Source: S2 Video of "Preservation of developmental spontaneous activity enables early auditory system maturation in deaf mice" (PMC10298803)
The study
The authors delete the gap junction protein connexin 26 (Cx26, gene Gjb2) from supporting cells of the mouse cochlear sensory epithelium, a model of congenital deafness, and study activity in the cochlea and central auditory system before and after hearing onset.

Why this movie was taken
It examines spiral ganglion neurons (SGNs), which receive glutamatergic input from inner hair cells. A Cx26 cKO (Tecta-Cre;Gjb2fl/fl;Snap25-T2A-GCaMP6s) cochlea was isolated before hearing onset (about P7), cultured overnight and imaged at room temperature. Neurons express the calcium sensor GCaMP6s (greyscale, brighter when calcium rises). Single panel; dashed lines in the opening frame mark the SGN region. NBQX (50 µM), an AMPA receptor antagonist, is washed on, followed by 40 mM K+ solution to check that cells can still respond. Confocal optical section about 3.6 µm thick, 2 images per second, playback 20 frames per second. The last frame's clock reads 699 sec; the opening frame has no clock. Scale bar 50 µm.

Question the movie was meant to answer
What calcium activity do SGNs show in this cochlea, and does it depend on AMPA receptors?

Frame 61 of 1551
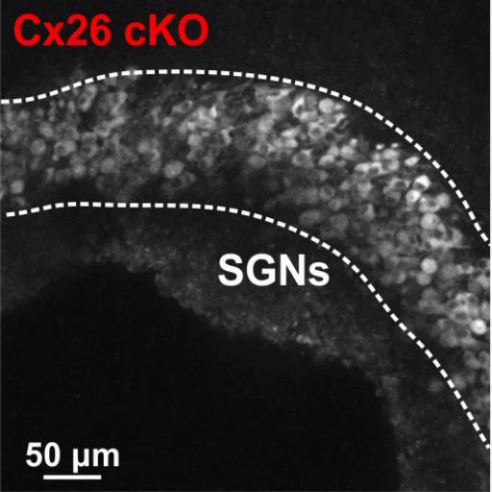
Spiral ganglion neurons (SGNs) are the bipolar cells that carry inner hair cell output to the brainstem. Their somata pack into the curved band, each roughly 10–15 µm across, with thin neurites running between some of them. From other work, the prehearing cochlea generates its own activity: supporting cells release ATP, purinergic signalling opens TMEM16A chloride channels, and the K+ that follows depolarizes nearby inner hair cells. These release glutamate onto AMPA receptors, so neighbouring SGNs fire together in bursts. Supporting cells here lack Cx26, which removes much of their gap junction coupling, so the question is whether hair cells still drive the neurons. Lost calcium transients in NBQX would implicate glutamatergic input; a later response to high K+ would show that the neurons remain excitable.

For now, the ganglion is densely populated, so many SGNs have survived to this age and through overnight culture. Many somata show a GCaMP6s cytoplasm around a dark nucleus, as expected for a sensor largely kept out of the nucleus. A few scattered cells are much brighter, some filled throughout; they may hold raised calcium, express more sensor, be cut off-centre or be stressed. A single frame cannot separate these, or establish whether the neurons are firing.

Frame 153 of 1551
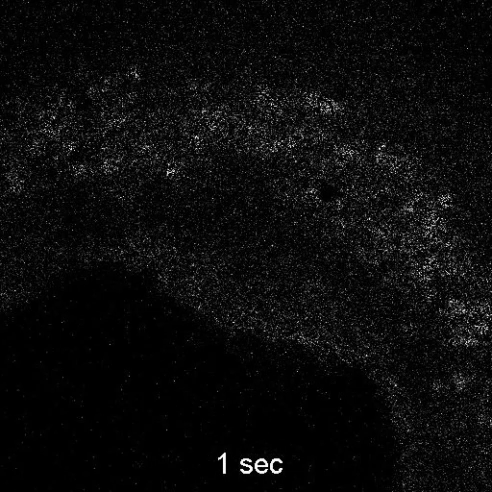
The SGNs are mostly at rest as the timed recording begins: at 1 s no group of neighbouring somata stands out strongly, although a few somata at the far end of the curve are still dimming, probably the tail of an event that began before the clock. The even glow of the cell bodies has gone, but the neurons have not lost calcium or died; the movie has passed from an anatomical still to what looks like a baseline-subtracted display. The faint speckle that still traces the ganglion is probably photon noise, which is larger where GCaMP6s is brighter, rather than firing.

The very bright somata seen earlier no longer stand out, which fits steady sensor signal removed with the baseline better than a calcium transient at this moment. One soma in the middle of the band is instead a dark spot, so it probably sits below its own reference level now and holds more calcium at other times. One second is too short to call the ganglion silent, since prehearing bursts are typically separated by many seconds.

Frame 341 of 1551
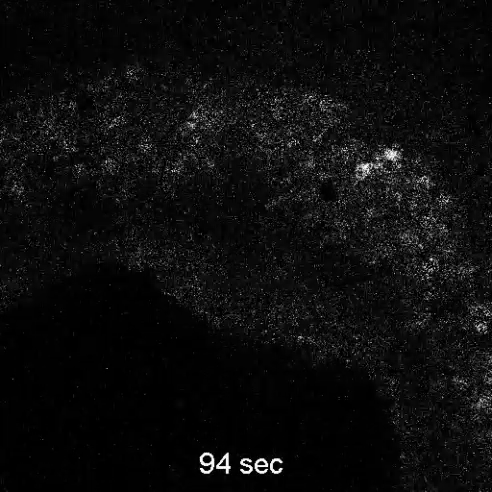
The SGNs are spontaneously active in local groups despite the loss of Cx26 from supporting cells, and the active stretch keeps changing. Two or three somata near the outer edge peak at 33 to 36 s and are dim again by about 45 s. A group on the other arm is lit from 51 to about 65 s, and at 67 to 76 s well over ten somata along the curve and toward its far end fire together. The outer-edge stretch then peaks at about 82 s and its neighbours along the curve at 88 to 90 s, leaving two somata still bright at 94 s. Each group clears within about 10 to 15 s, so these are reversible GCaMP6s transients rather than steadily overloaded cells, and at any moment most of the ganglion stays quiet.

Neighbouring SGNs generally contact nearby inner hair cells, so co-activation in changing places suggests that hair cells are still being excited locally, probably through ATP and K+ released by supporting cells. Hair cells can also fire without that drive, as shown in Cx30-null cochleae (PMC5242392), and intrinsic SGN firing or direct purinergic excitation remains possible; NBQX should help with the last two. The dark soma has not risen, so its presumed higher-calcium state is still unseen.

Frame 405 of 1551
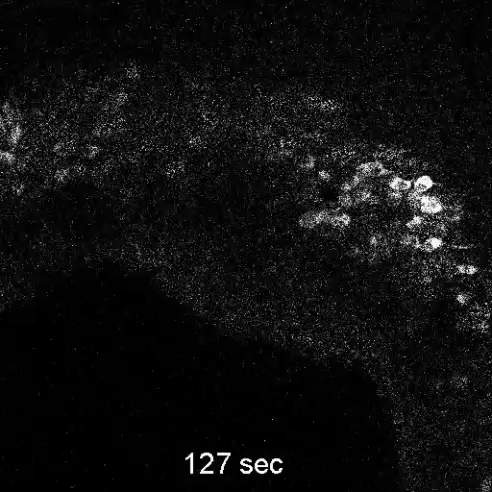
SGNs keep firing in local bursts, and the active patch keeps changing until the largest event so far begins. As the last pair fades, an adjoining stretch nearer the middle of the band brightens by 100 s, involves roughly ten somata at 105 s and is largely dim again by 111 s. A few somata on the other arm follow at about 120 s. By 126 s a dozen or more neighbours along the curve, quiet 1.5 s earlier, have lit up together, while a separate group glows at the far end of the other arm and the neurons between stay quiet.

Recruitment within about 1.5 s fits a shared drive better than independent intrinsic firing. The likeliest source is a few neighbouring inner hair cells depolarized together, suggesting that local excitation persists without Cx26; direct purinergic excitation is not excluded. Thin neurites light up beside some somata, probably because spikes carry calcium entry into them. The dark soma is still dark among its active neighbours at 127 s.

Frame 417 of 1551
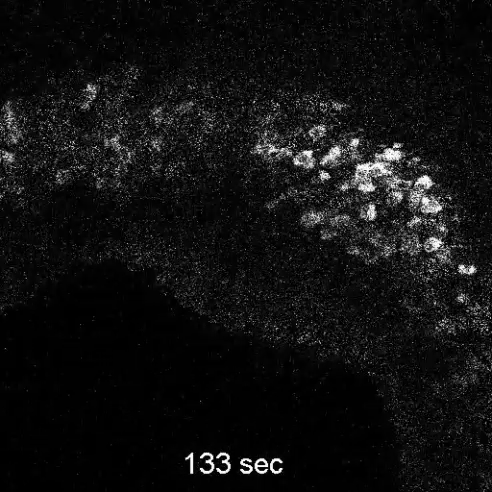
The burst is spreading through the ganglion: SGNs along the curve recruit first, then their neighbours toward the middle of the band. The early cells are still lit as somata along the outer edge join by 130 s, and more beyond them brighten by 133 s. That is roughly 100 µm in 6 s, far too slow for spikes conducting between cells. A smaller group toward the far end of the curve also begins to glow by about 132 s, so the burst is extending in both directions from its starting stretch. It fits a drive creeping along the row of inner hair cells, probably ATP and K+ spreading among supporting cells, possibly by extracellular diffusion since Cx26 coupling is lost. Slow GCaMP6s decay makes successive firing look more simultaneous than it is.

A few somata on the other arm also rise from about 129 s, perhaps from a separate source. The dark soma brightens at about 131 s and now blends into its surroundings, so it probably gained calcium late.

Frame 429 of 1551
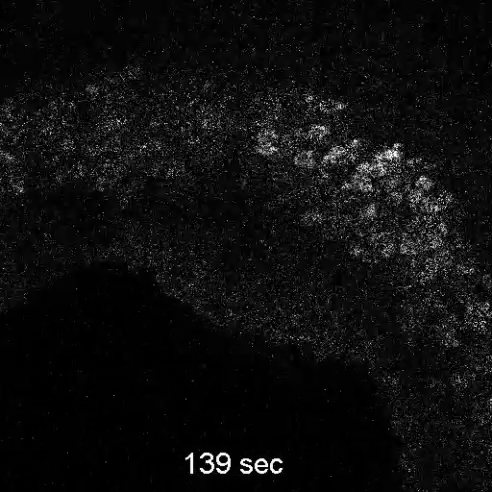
The burst is ending: SGNs have stopped being driven strongly and are clearing their calcium. The somata along the curve dim over about 6 s, and by 139 s only faint rings and patches remain, brightest toward the outer edge. Decline roughly follows recruitment, with early cells along the curve fading by 135 to 136 s while later-joining somata toward the middle hold signal longer, as expected if a drive passed along the row of hair cells. The fall probably combines waning glutamate input, calcium extrusion and uptake into stores, and slow GCaMP6s unbinding at room temperature, so the glow outlasts the spikes.

The burst gained no clear new stretch toward the middle, and its late extension to the far end of the curve, peaking near 135 s, was weak, so the excitation stayed bounded. Probably released ATP was broken down and K+ diluted or taken up before reaching more hair cells; in other work, osmotic shrinkage of supporting cells enlarges the extracellular space and so dilutes the K+ (PMC13237392). The dimmer group on the other arm also fades. This recovery argues against sustained calcium overload, but does not yet identify AMPA receptors as the route. The formerly dark soma does not clear with its neighbours, so its calcium, or its focus, is not simply following the burst.

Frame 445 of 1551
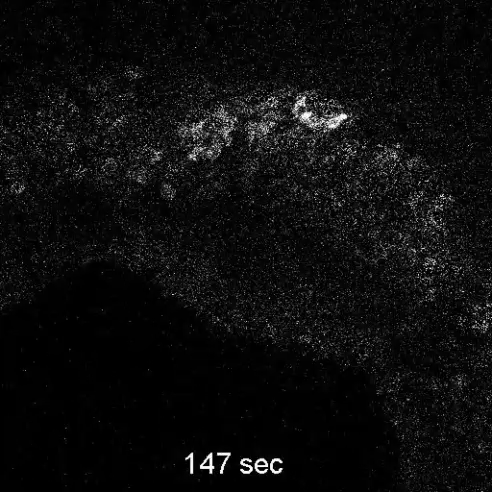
A new burst is starting among SGNs beside the stretch that has just gone quiet. The earlier group along the curve continues clearing calcium until only a faint glow remains at 144 s. By 145 s, small parts of two or three somata at the outer edge, nearer the middle of the band, light up. By 147 s their calcium signal forms bright crescents. These bend around a round soma that was evenly filled and very bright in the opening view and that does not brighten itself, so it is a quiet neighbour rather than the nucleus of a responding cell. A dimmer cluster several cell widths toward the other arm rises almost in step, along with a few scattered somata.

The onset is much faster than the preceding decay, as expected when spikes admit calcium rapidly and removal is slow. Near-synchronous recruitment suggests a fresh local drive, probably to neighbouring hair cells, although a delayed restart of the earlier spread is possible. The stretch along the curve does not refire, perhaps because its drive is spent or its source is still recovering. Hair cell input remains unproven until NBQX.

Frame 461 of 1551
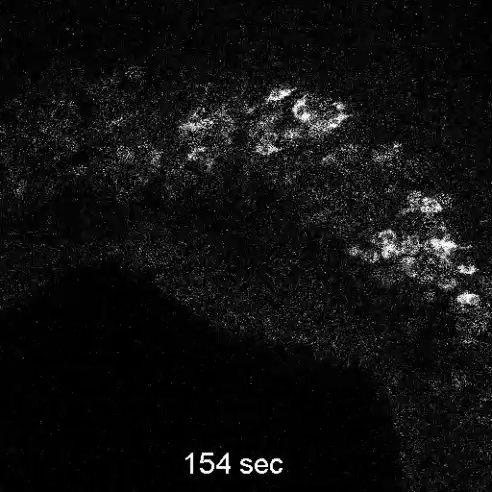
The SGNs are now driven at two places in succession. The first burst peaks around 150 to 151 s as neighbours on both sides join the crescent-shaped somata, and it is already fading by 154 s. As it peaks, a separate group of roughly ten somata along the curve starts to rise at 151 s and is bright by 153 s; a pair nearer the outer edge brightens last, by 154 s.

The few somata between the groups rise only weakly from 148 s, so the curve was probably excited by its own source rather than by a strong front passing through, though a weak spread cannot be ruled out. Within each group, staggered recruitment over a few seconds again fits ATP or K+ reaching successive hair cells.

SGNs in or beside the stretch along the curve thus fire again about 25 s after its previous burst, so their drive recovers or a neighbouring source takes over.

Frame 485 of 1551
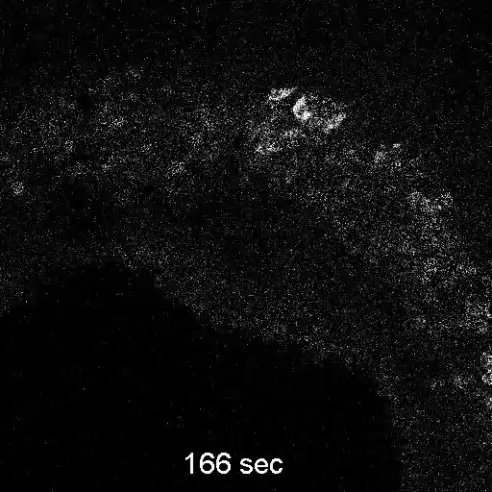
The SGNs at the outer edge fire a second, more restricted burst while the group along the curve recovers. The crescent-shaped somata have nearly cleared their calcium by 159 s, then brighten again at 160 s, stay bright to 165 s and are dimming at 166 s. A few adjacent somata rejoin, but the cluster toward the other arm keeps fading. The same hair cells have probably been re-excited by a smaller or briefer pulse of ATP and K+, too weak to recruit the whole earlier group. Re-firing about 10 s after the last peak means that any refractory period here is short.

Along the curve, somata stay bright to about 159 s and are mostly dim by 163 s. Somata farther along begin to glow as these fade, with a few at the edge of view lit by 166 s. This fits a drive moving away from the middle, though a separate source just out of view is possible. Intrinsic re-firing also remains possible until NBQX.

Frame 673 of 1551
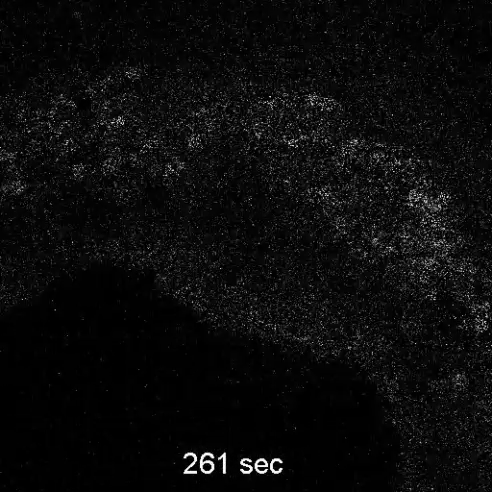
The SGNs keep bursting in one stretch after another, with one clear pause. As the outer-edge group clears, two separate groups fire almost together at 171 to 174 s, one along the curve toward the middle and one at its far end, roughly 140 µm apart with quiet neurons between them. The far end of the other arm glows weakly from 184 s, and somata along the curve fire at 189 to 195 s. A few scattered somata on the other arm brighten at about 204 s. They are the same ones that lit at 51 to 57 s, so this set probably shares input from the same few hair cells.

From about 211 to 234 s no group is active, a pause of about 22 s. Somata at the far end of the curve then fire at 234 to 240 s, with those farther along recruited by 237 s, and a strong burst along the curve peaks at 252 s with signal in a neurite and fades by 261 s. The pause was therefore not a lasting loss of drive. It probably reflects a chance gap between releases of ATP and K+ near these hair cells.

Nearly simultaneous groups so far apart fit separate sources better than one front. The soma that was dark before 130 s holds its raised signal through these bursts until about 260 s, so its calcium, or its focus, is changing independently of the shared drive.

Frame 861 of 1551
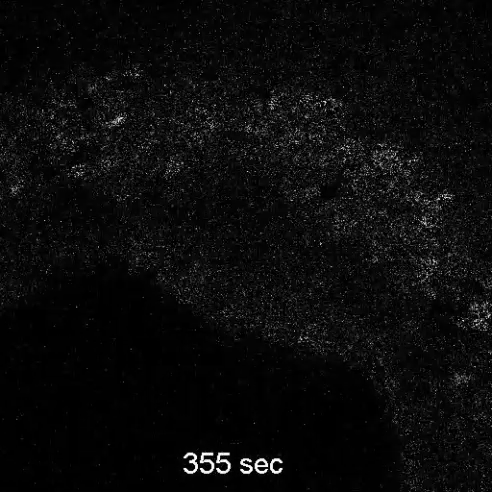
The SGNs burst repeatedly, in different stretches, about every 15 to 20 s, so the cells and their drive have not run down. The scattered set on the other arm seen at 57 and 204 s fires weakly again at about 268 s, and a different small group there lights at 280 s. The far end of the curve starts at 289 s and a dozen or more somata along the curve follow by 292 s, with a neurite carrying signal beside one. Neighbours nearer the middle fire at 306 to 310 s, mainly two or three outer-edge somata at 322 to 330 s, and a dozen or more between these stretches at 340 to 348 s.

The glow falls almost to baseline between these strong events, so they are separate bursts rather than one wave creeping along the hair cell row. Within the first, recruitment from the far end along the curve in about 3 s fits a local spread. Repeated firing of the same sets favours fixed groups of hair cells feeding fixed groups of neurons.

By 354 s the ganglion is quiet again, with no drug yet marked. The soma near the middle loses its raised signal between about 260 and 290 s and sits dark again, apart from brief partial rises with neighbouring bursts, consistent with calcium that had risen and since fallen.

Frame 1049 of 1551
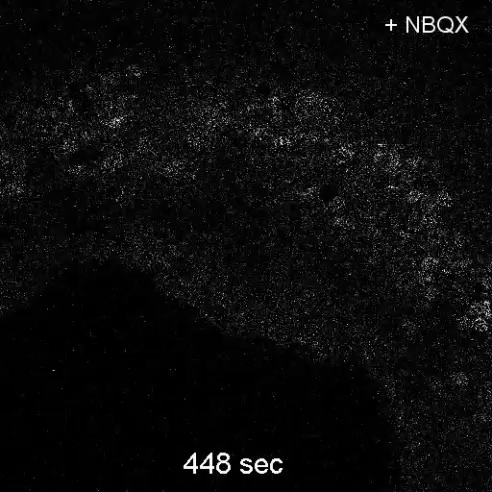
The SGNs stay quiet once NBQX is marked, as expected if their bursts need glutamate acting on AMPA receptors. The drug label appears at 375 s, and no group of somata lights up from then to 448 s. The same somata keep a faint, steady glow, probably slight baseline mismatch or focus drift rather than firing, and the dark soma stays low.

NBQX competes with glutamate at the receptor, so supporting cells and hair cells may still be active upstream while their signal fails to reach the neurons. Direct purinergic excitation or intrinsic firing should have largely survived, so the silence weakens both.

The last burst ended at about 352 s, some 22 s before the label, so the silence did not begin with it. That gap is no longer than the longest pause seen between bursts, also about 22 s, whereas the ganglion has now been quiet for about 95 s. Another pause is therefore already unlikely. Rundown of the neurons is not excluded; a high K+ response would test it.

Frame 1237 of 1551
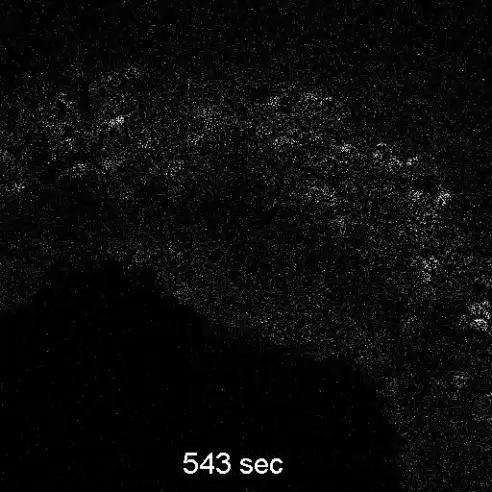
The SGNs remain silent as a population through 543 s, about 170 s after NBQX was marked and 190 s after the last burst. The longest drug-free pause was only about 22 s, so loss of AMPA receptor drive explains this far better than another pause. No group of neighbours brightens, and the same somata keep their faint glow. Hair cells may still be releasing glutamate that the neurons cannot detect.

The NBQX label disappears at about 475 s, but no burst returns. The label may mark only wash-in, or the drug may be leaving the tissue slowly; either way, recovery has not been shown.

The dark soma brightens from about 480 s and keeps rising without its neighbours, as it stayed raised between 131 and 260 s. Its signal therefore changes slowly and independently of AMPA input, though a slight focus shift could also do this.

Rundown of the neurons remains possible; high K+ should test it.

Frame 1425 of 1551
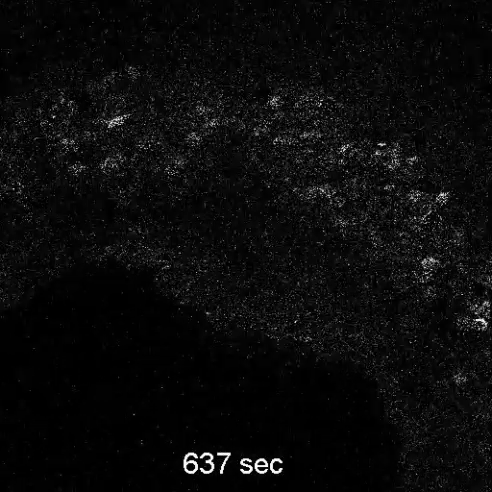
The SGNs remain silent through 637 s: no group of neighbours fires, roughly 260 s after NBQX was marked and 285 s after the last burst. Before the drug the ganglion rarely went 20 s without a burst, so this is more than ten times the longest pause. A chance pause is very unlikely, and loss of AMPA receptor drive from hair cells remains the best explanation. No burst has returned since the NBQX label disappeared, so the drug is probably still in the tissue, whether because it is still being perfused or because it clears slowly.

The same scattered somata keep a weak glow, and a few show slightly sharper rims, such as the one at the far end of the curve. These signals build slowly instead of rising and decaying over about 10 s. The tissue has crept by roughly 1 µm over the same period, so they probably reflect a small shift against the baseline, although a small rise in resting calcium is possible.

No high K+ response has appeared yet, so the silence cannot yet be separated from rundown of the neurons.

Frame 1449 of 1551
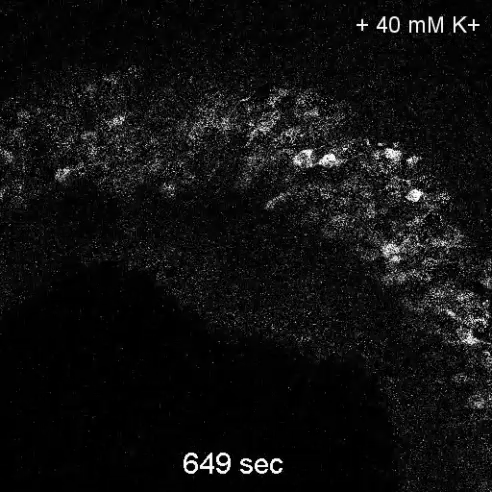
High K+ is now depolarizing the SGNs directly, and many respond, so they were still alive and excitable during the silence in NBQX. At 40 mM outside, the K+ equilibrium potential should move to roughly -30 mV, enough to open voltage-gated calcium channels without AMPA receptors. From the label at 640 s, one soma on the curve strengthens by 643 to 645 s, a neighbouring pair near the outer edge appears at 646 s, and by 649 s all three are bright, with others along the curve and a neurite.

Unlike the earlier bursts, the rise is not confined to one patch: a weaker glow spreads along much of the band. The other arm lags, probably because K+ arrives there later, though excitability may differ. Some brightening could come from tissue swelling or movement, but not the strongest somata.

This weakens rundown as the cause of silence and strengthens AMPA receptor block. K+ also depolarizes hair cells, so glutamate acting on other receptors could contribute.

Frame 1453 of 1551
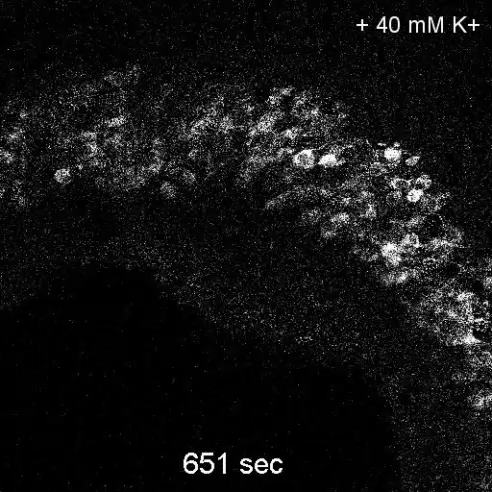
The high K+ response is spreading from a few early SGNs to much of the ganglion, so the ability to respond is widespread. Between 649 and 651 s, two neighbours of a bright soma on the curve fill in as rings around dark nuclei. A cluster farther along strengthens and gains a neighbour, and somata toward the inner edge emerge. The early responders stay bright, as expected while K+ keeps them depolarized and calcium channels keep admitting calcium.

The other arm is now joining, though more weakly: one soma becomes a clear round profile and several others glow. Its lag therefore looks more like later K+ arrival than lost excitability. Uneven recruitment within a patch probably reflects local K+ diffusion and differences in channel or sensor levels. Round dark spots remain among the responders at the outer edge and on the curve. The clearest coincide with evenly filled, very bright somata of the opening view, so these cells are present but have not responded.

This broad recovery further weakens rundown as the cause of silence in NBQX.

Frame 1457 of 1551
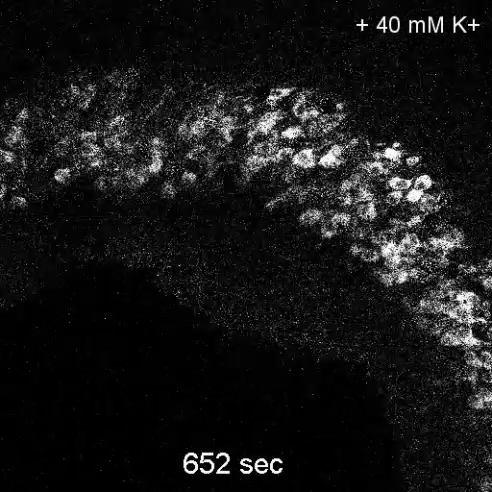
Calcium entry is now accelerating across the SGN population as high K+ takes hold. After about 10 s in which only scattered cells led, many more respond within 1 to 2 s. On the curve, the cells that were thin rings at 651 s brighten to thick-walled profiles by 652 s, and paler neighbours between them and along the inner edge emerge as distinct somata. The cluster toward the middle strengthens as well, while the early responders stay bright.

The steep recruitment probably reflects rising local K+ carrying many neurons past the threshold of their voltage-gated calcium channels at nearly the same time; slow GCaMP6s binding would also delay the visible rise.

The other arm now shows several defined somata, still dimmer, which supports later K+ arrival over lost excitability. The evenly filled somata at the outer edge and on the curve still show no rise while their neighbours brighten around them.

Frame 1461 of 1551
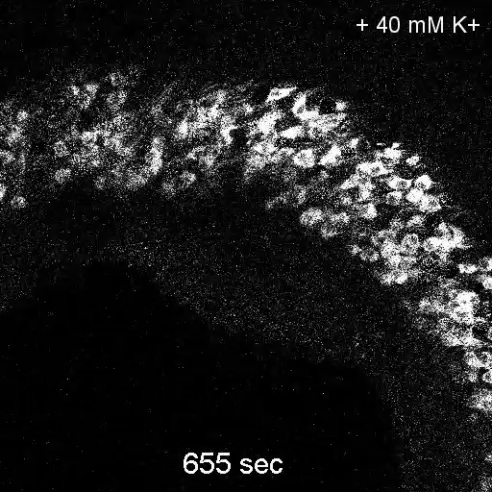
The SGNs are now close to a population-wide response: calcium entry has reached most somata along the curve, including cells that high K+ had barely affected before. Between 652 and 655 s, paler neighbours between the early responders and at the outer edge strengthen into rings around dark nuclei, while the early responders stay bright, as expected under sustained depolarization. The inner edge of the curve led and its outer edge follows by a few seconds, which fits K+ reaching the tissue unevenly. The stretch toward the middle rises strongly too, and the other arm gains more gradually, so its excitability is delayed or weaker rather than lost.

Sharp dark spots remain at the outer edge and on the curve, bordered by bright crescents. The clearest match evenly filled, very bright somata of the opening view, and the surrounding cells have barely moved, so these are probably unresponsive neurons, perhaps damaged or with their sensor already saturated by calcium, rather than cells displaced by swelling.

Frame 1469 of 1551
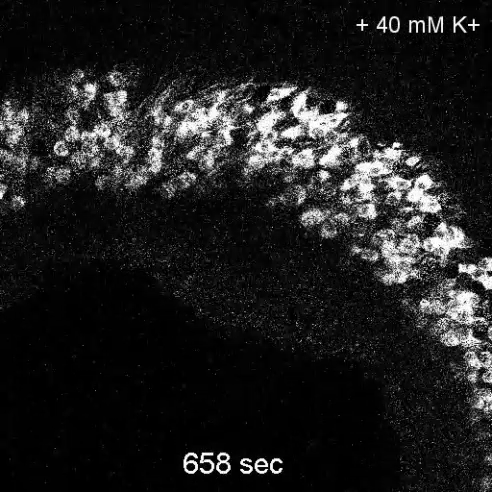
The slower arm of the ganglion is catching up, so its SGNs were delayed rather than inexcitable. Between 655 and 658 s, hazy patches there resolve into distinct somata, several with GCaMP6s signal ringing a dark nucleus, and more cells near the outer edge join. The gradual, patchy gain fits K+ still diffusing into that tissue, although weaker channel or sensor expression may also keep these cells dimmer.

Toward the middle, somata strengthen further and thin neurites along the outer edge become clearer, probably because depolarization opens calcium channels in the processes as well as the cell bodies. Along the curve, most somata stay bright with little further gain. Their calcium entry and removal may be nearing balance, though display saturation could hide a continuing rise in the brightest.

The sharp dark spots beside bright cells persist where evenly filled somata lay in the opening view, so those neurons still do not respond. The broader response makes general rundown during NBQX still less likely.

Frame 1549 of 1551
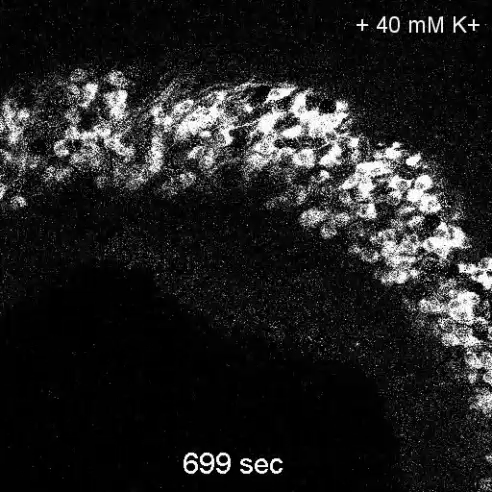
The SGNs now hold raised calcium for about 40 s rather than bursting and recovering. Somata across the ganglion stay bright from 658 to 699 s with no clear fading, as expected while K+ keeps them depolarized: some calcium channels probably stay open, with entry roughly balanced by extrusion and uptake, though display saturation could hide slow drift in the brightest cells. The evenly filled somata of the opening view remain dark, so a few neurons never respond, probably because they are damaged or their sensor is already saturated.

The other arm gains a little more and then holds, staying dimmer throughout, so late K+ arrival alone does not explain it. It was dimmer than the curve by a similar factor in the opening view, so lower sensor expression or poorer focus probably accounts for most of the difference.

Taken together, SGNs here fired spontaneous local bursts despite Cx26 loss from supporting cells, fell silent in NBQX, and remained responsive to K+. AMPA receptor input, most likely from inner hair cells, best explains the bursts. Recovery after washout was not shown, and the upstream trigger was not imaged.

